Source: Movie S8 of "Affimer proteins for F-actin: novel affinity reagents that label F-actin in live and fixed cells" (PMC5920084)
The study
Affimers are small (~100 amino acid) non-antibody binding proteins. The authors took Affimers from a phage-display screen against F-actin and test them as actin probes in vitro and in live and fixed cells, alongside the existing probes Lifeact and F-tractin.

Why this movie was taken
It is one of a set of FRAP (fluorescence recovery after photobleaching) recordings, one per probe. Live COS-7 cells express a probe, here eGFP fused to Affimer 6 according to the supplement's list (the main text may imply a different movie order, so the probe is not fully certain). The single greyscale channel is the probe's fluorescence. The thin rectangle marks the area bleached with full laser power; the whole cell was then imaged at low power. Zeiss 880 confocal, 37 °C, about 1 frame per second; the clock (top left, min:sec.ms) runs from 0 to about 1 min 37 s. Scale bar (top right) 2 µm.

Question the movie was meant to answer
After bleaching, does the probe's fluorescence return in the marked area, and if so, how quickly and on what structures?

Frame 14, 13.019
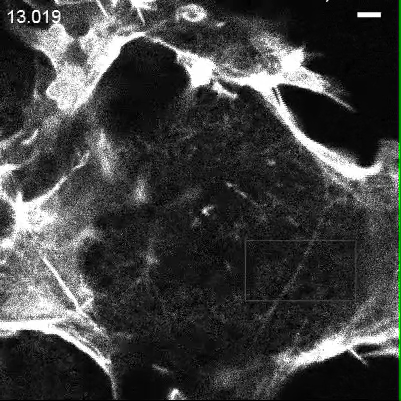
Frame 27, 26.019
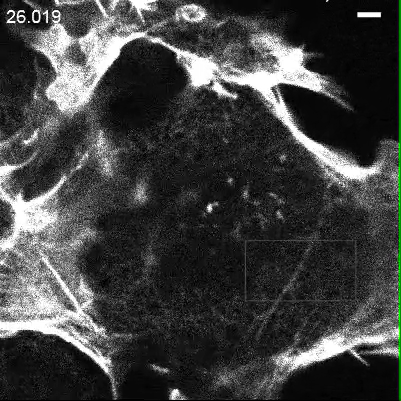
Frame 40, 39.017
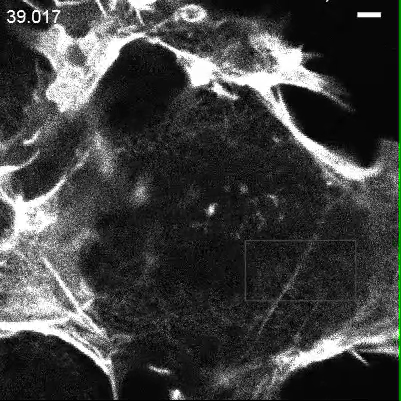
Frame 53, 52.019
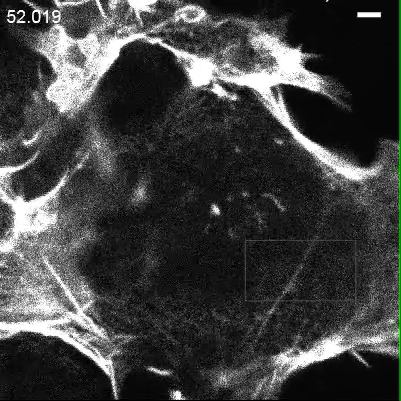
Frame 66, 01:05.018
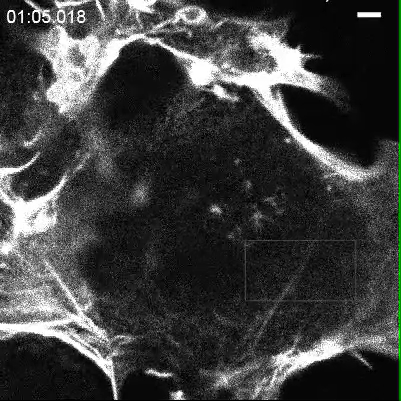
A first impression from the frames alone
Actin repeatedly switches between puncta, threads and branched shapes at one persistent site. Frames: a beaded rod (11-13 s), puncta and short segments (20-26 s), a bent thread (49-52 s), a branched cluster (61-75 s) and dots again (83-97 s) succeed one another within a few micrometres, while the bundles barely move. Inference: a lasting membrane platform such as endosome tubules, Golgi or mitochondria could be cyclically coated with actin; small dorsal ruffles are an alternative. Recurrence at one place is harder to explain by focus drift in one direction.

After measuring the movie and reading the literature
A patch of restless actin dots and threads
In the one cell filmed, a patch about 9 µm wide of small actin dots, threads and one star-like cluster rearranges over seconds while a nearby cable hardly changes, but it is several neighbouring objects rather than one structure cycling through shapes, and what they sit on was not tested.

Above and left of the bleached rectangle in this one COS-7 cell lies a patch of actin spots and threads about 9 by 6 µm. The first reader saw it switch repeatedly between dots, threads and branched shapes. Its activity is real; the switching and any membrane platform are not shown. No z-stack, marker or inhibitor exists for this cell, so the cause is untested.

The patch holds five to nine objects above noise in all 14 sampled frames, a dim control area none or one. Its image correlates 0.50 with itself ten frames later, the bundle in the rectangle 0.73. Shifting or blurring does not restore the match. The early frames 9-37 alone give 0.56 against 0.77 for the bundle and 0.95 for bright rods.

Frame by frame, the succession of shapes is a set of neighbours. A rod at upper left breaks into dots near 21-29 s. A different object at upper right becomes a curved thread at 43-59 s. The brightest spot rounds up, then stretches and leaves a second spot. A faint branched figure stays within about 0.35 µm, nearly fades at frame 41, then becomes a star roughly three times brighter by frame 76 and is still there at the end.

Several results go against the finding. No period appears. Pixels that turn on twice (15%) would also follow from passing dots. Two of the four fastest-changing tiles of the field lie mostly above the patch, so the activity is not limited to one site. Focus also changes: the lower edge sharpens as the bundle blurs, which may produce late fading and the star's brightening.

None of five other movies repeats it. The same search finds no fast tile in S7, S9 or S10, and six of 68 in the ruffling Lifeact cell S6. S12, with Affimer 6 in B16 cells, has interior puncta and a star but is too slow to compare.

Figure 7A is this cell, patch visible but unmarked; Figures 6 and 9 show dynamic regions and puncta with this probe in B16 cells. Nearest in print are mobile cortical actin clusters, then cortical stars and endosome-bud actin in COS-7. Mitochondrial cycling, lasting 3-5 minutes, is too slow.

The fair reading is one more example of known small actin structures. A fast z-stack with membrane and endosome markers would tell cortex from endosomes.

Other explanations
1. Focus change: present. The lower cell brightens (23 to 39) and sharpens (0.024 to 0.040) while the bundle (0.318 to 0.093) and top protrusions (0.030 to 0.022) lose sharpness. It may account for the left spot's fading (peak 186 to 37) and for the star's late brightening, which cannot be separated from it. Against it as sole cause: equally strong change in frames 9-37, when the rods hold 0.95. Sole cause about 10%; contributor about 85%. The blur test covers in-plane blur, not new structures entering the plane.
2. Dorsal microvilli or small ruffles moving through the plane: fits dots becoming threads; no z-stack. About 20%, inside the cortical share.
3. Mitochondrial actin cycling: known in COS-7, but actin stays 3-5 min on a subpopulation. About 7%.
4. Golgi or centrosome actin: the dim neighbouring area may be nucleus; no marker. About 10%.
5. Probe-induced clusters: the paper finds no change in mCherry-actin turnover, not tested on these spots. About 5%.
6. Noise or compression: excluded as the main cause by the control area.

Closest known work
Nearest: PMC5708734 (passages opened): sub-micron cortical actin clusters in living cells, moving on the meshwork, Arp2/3-dependent, linked to filaments. Same: discrete moving spots joined to threads. Differs: near the membrane, NRK and HeLa cells, Lifeact. What is left as new: only one more example, in a COS-7 cell with Affimer 6, grouped in one patch with a star; depth unknown.
PMC5316839 (passages opened): cortical vortices, stars and asters in HeLa at the coverslip; stars move only slightly. Transitions followed over hours of adhesion.
PMC9274145 (passages opened): COS-7 late endosomes with confined actin at the bud neck, filmed every 2 s; markers present there, absent here.
PMC3380866 (passages opened): WASH/actin domains on endosomes in 3T3 cells; position fluctuates and endosomes leave the plane.
PMC5056443 (passages opened): actin cycling on mitochondria, COS-7 included; too slow.
PMC11076292 (abstract only): interphase actin wave on mitochondria.

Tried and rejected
Repeated frames: none. Lateral drift and in-plane blur as sole cause: rejected. Period: none found, record too short for slow ones. Pixel re-use as proof of cycling: rejected. My own earlier wording that the branched figure 'condenses': withdrawn, since it brightens and enlarges. My own earlier count of S12 as a repeat and its star as 'steady for minutes': withdrawn; correlation with frame 6 is 0.92 at frame 7, 0.82 at frame 10, 0.62-0.66 at frames 14-16 and 0.10 at frame 20, though the spot is visible by eye at frame 20. Activity limited to one site: not supported. S10 spots as the same behaviour: rejected, static (0.82 at lag 20, about 39 s).

